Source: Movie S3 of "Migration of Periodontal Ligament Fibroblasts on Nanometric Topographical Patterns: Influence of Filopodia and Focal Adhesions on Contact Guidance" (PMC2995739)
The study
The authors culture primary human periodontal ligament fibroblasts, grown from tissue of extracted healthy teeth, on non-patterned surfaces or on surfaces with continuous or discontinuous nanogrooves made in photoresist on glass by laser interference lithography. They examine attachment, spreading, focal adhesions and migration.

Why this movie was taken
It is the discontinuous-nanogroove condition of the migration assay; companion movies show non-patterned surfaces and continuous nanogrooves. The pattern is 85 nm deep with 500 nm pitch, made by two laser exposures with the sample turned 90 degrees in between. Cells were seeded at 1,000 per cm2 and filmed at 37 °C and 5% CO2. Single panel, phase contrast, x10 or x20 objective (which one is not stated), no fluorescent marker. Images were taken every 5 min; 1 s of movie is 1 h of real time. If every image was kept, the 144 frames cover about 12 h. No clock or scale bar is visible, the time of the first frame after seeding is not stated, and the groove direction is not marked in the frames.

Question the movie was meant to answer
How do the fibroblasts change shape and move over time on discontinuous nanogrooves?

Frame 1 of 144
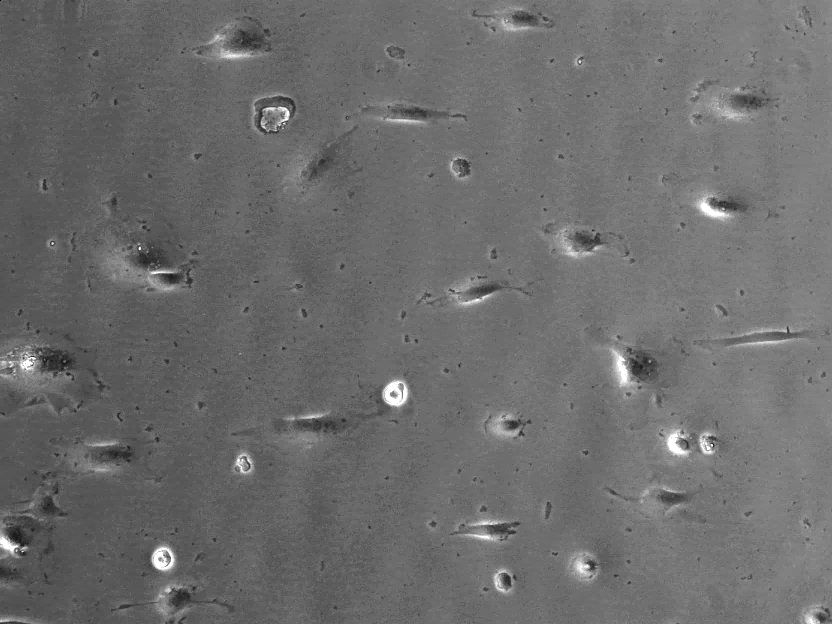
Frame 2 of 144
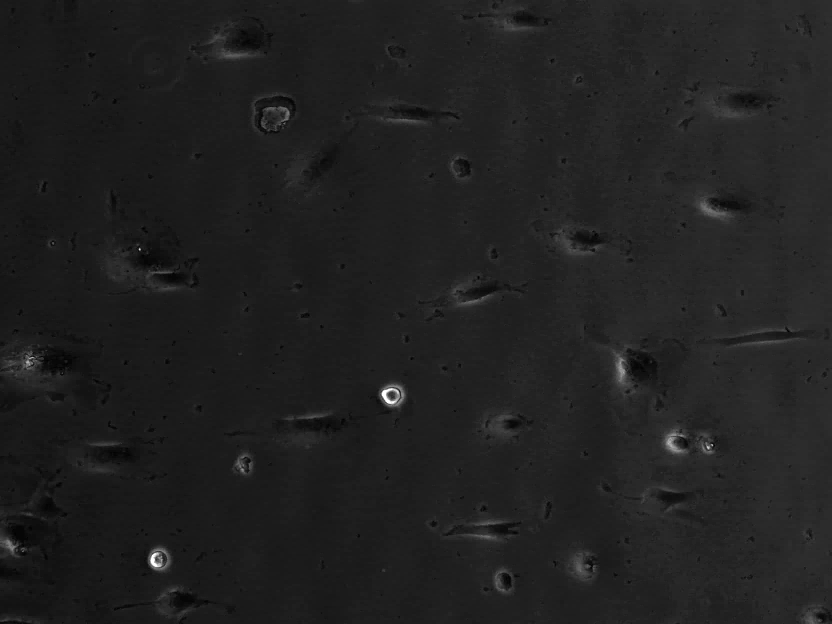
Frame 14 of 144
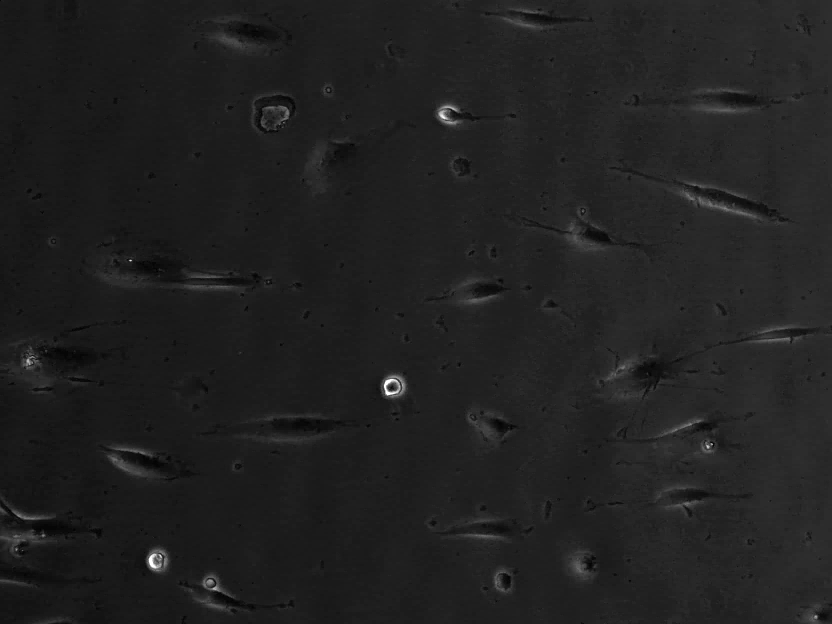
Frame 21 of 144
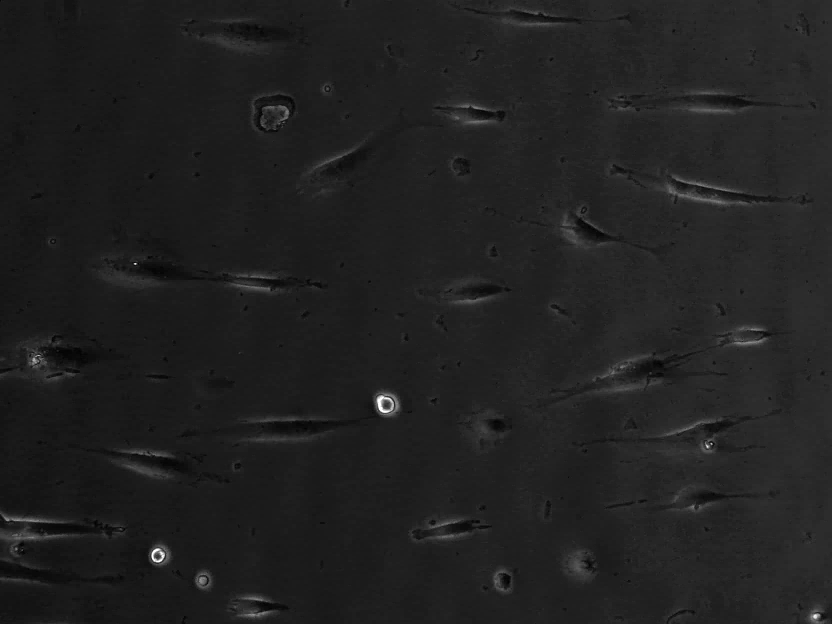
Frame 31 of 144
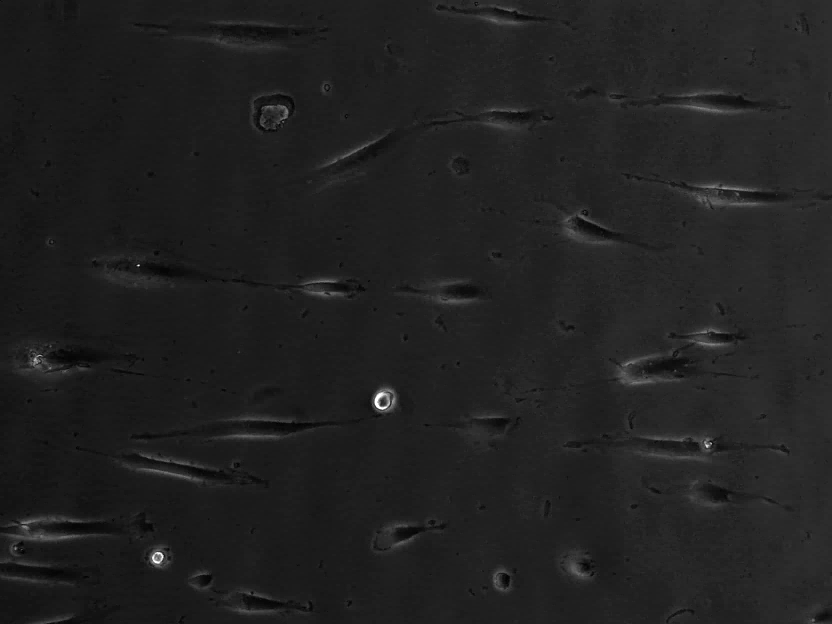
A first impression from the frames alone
A very thin fan-shaped lamella with no visible cell body travels along the axis, then stalls and leaves a granular residue. Seen: a flat, low-contrast, roughly triangular patch lies beside the left-edge cell in frames 1-5. It appears at the end of a thread by frame 9, and by frame 13 is a fan well separated from any cell body. It keeps moving rightward to about frame 31, covering very roughly a quarter of the field width. It then stops, and a dark granular remnant stays at nearly that place to the end. Broken rods and dots lie between it and the left-edge cell. Known: anucleate lamellar fragments of some cells can crawl by themselves, and thin processes can carry fan-like growth tips. Inference: this is either a self-moving fragment or the tip of a process almost too thin to resolve. Either would mean protrusion and guidance can run far from the cell body. The notes do not mention it; the fan stranded by the central cell around frames 111-127 may be a second, related case.

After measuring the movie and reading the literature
Cell's leading fan on a nearly invisible leash
In one event, a flat moving patch that looks like a free-crawling piece of cell is most probably the far tip of a fibroblast, drawn out on a thread almost too thin to see; a lump travels back along the line toward the cell, and the tip is finally left behind as residue.

Fibroblasts on grooved surfaces stretch along one axis and move by extending an end. In this movie one extension looks like a piece of cell travelling alone. Two limits come first: there is no membrane or nuclear label, and the part of the line next to the patch could not be detected in 2 of 4 time windows. Everything below about the main patch is one event.

The moving patch is real. It starts against the lower-right margin of a granular cell, and its front goes from x=122 in frame 2 to x=305 in frame 42, 22% of the field, in two bursts separated by a near-stop at frames 19-26. Fixed marks drift by no more than 3 px. No nucleus-like body is seen in it.

From frame 9 to 16 a dark line joins it to a rod beside the cell, scoring above all 24 cell-free comparison positions in 8 of 8 frames. Later the part next to the patch is lost in frames 18-21 and 26-27, detected in 22-25, and marginal in 29-33. Meanwhile a dark rod leaves the back of the patch and travels the other way, from x=177 to 106 between frames 17 and 33, joining the cell by about frame 36. From frame 28 dots lie on the line. Two separate from 52 to 77 px between frames 34 and 48, as a strand pulled from both ends would; but they go on separating after frame 48, when all four slide right, which simple recoil does not predict. The patch ends as dotted residue.

I favour a process with a spread tip and an extremely thin shaft (about 75%). What the rod is made of, tension in the strand, and release from the cell are untested. In 2 of 2 comparison events in this movie a fan is tethered: another fibroblast carries one on a plainly visible thread at frames 112-122 and is not stranded as the first reader suspected, and a small fan above the granular cell withdraws to it. Stranding happened in 1 of 3 events. None was seen in the three companion movies, sampled coarsely.

A fragment cut loose near frames 16-18 remains possible (about 20%), because it could trail its own fibre. A membrane label or a laser cut would decide.

The paper shows a fixed process with a flat end (Fig. 5B) and a still containing the residue (Fig. 6C); I found no account of these dynamics in what I read. The nearest opened work is growth-cone-like waves in neurites. What remains is a new example of a known kind; the inward lump is its least ordinary part.

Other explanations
1. Fragment severed around f16-18, then crawling alone (~20%). For: rod-to-fan not detected in f18-21 and f26-27, the latter at the start of the second burst; beads keep separating after f48. Against: rod-to-fan detected in f22-25 and marginally f29-33. A fragment could trail its own fibre, so this is not excluded.
2. Very flat whole cell with nucleus (~3%). Against: no body or nucleus-like density seen; it ends as dotted residue.
3. Debris, medium flow or drift (~1%). Against: fixed marks move <=3 px; a rod on the same line moves the opposite way.
4. Tip of a process from another spindle entering at the left edge, y~400 (~20% as to parent). For: a dark piece on that line runs right from x~0-35 to ~60 in f9-18. Against: it and the fan-side rods converge on the granular cell.
5. Passive retraction fibre left by a moving body. Fits the late beads and residue, not the outward moving fan of f2-31.

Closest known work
Nearest opened: PMC5741660 (passages): growth-cone-like actin waves run along neurites at 2-3 um/min, mainly outward, with transient tip retraction. Same: fan-like tip on a thin shaft with travelling swellings. Left as new: a fibroblast, a lump running inward (~0.3 um/min by an uncertain bar), and stranding of the tip, in one unlabelled event.
PMC7374753 (opened, passages): fibroblast twines on suspended aligned fibres arise from actin waves and widen into sheets. Same: thin extension becoming lamella. Differs: lateral, fibre-based, contractile.
PMC2995739 (source; opened): same movie; reports dominant end extensions, not these dynamics.
Abstract openings only: PMC9982589 (protrusive tips on 1D fibres), PMC7407199 (elongated NCKAP1-null fibroblasts), PMC11473597, PMC9786993, PMC9950420 (swellings on retraction fibres, migrasomes; no marker here, so bead identity unknown), PMC5206284 (model of moving lamellipodial fragments; rival 1).
Work on autonomous cytoplasmic fragments and on myosin-II-depleted fibroblasts pulling apart is a lead from memory; searches did not return it, so it was not compared and novelty may be overstated.

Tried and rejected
First contrast sheets were spoiled by RGB frames and redone in grey. The first drift test is invalid and the second failed; replaced by template matching. The first thread null and edge finder were contaminated by cells, with null maxima above most of the line scores; replaced by cell-free nulls and a seeded edge finder. In S1 a small bright object with a dotted trail (f10-40) looked similar, but it drifted in like floating debris and moves off after f40, so not counted. A long thread from a spindle moving left to a patch at x~300, y~410 (f41-60) was treated as a passive retraction fibre, not a repeat. A link between rod departure and tip bursts cannot be tested with one event.

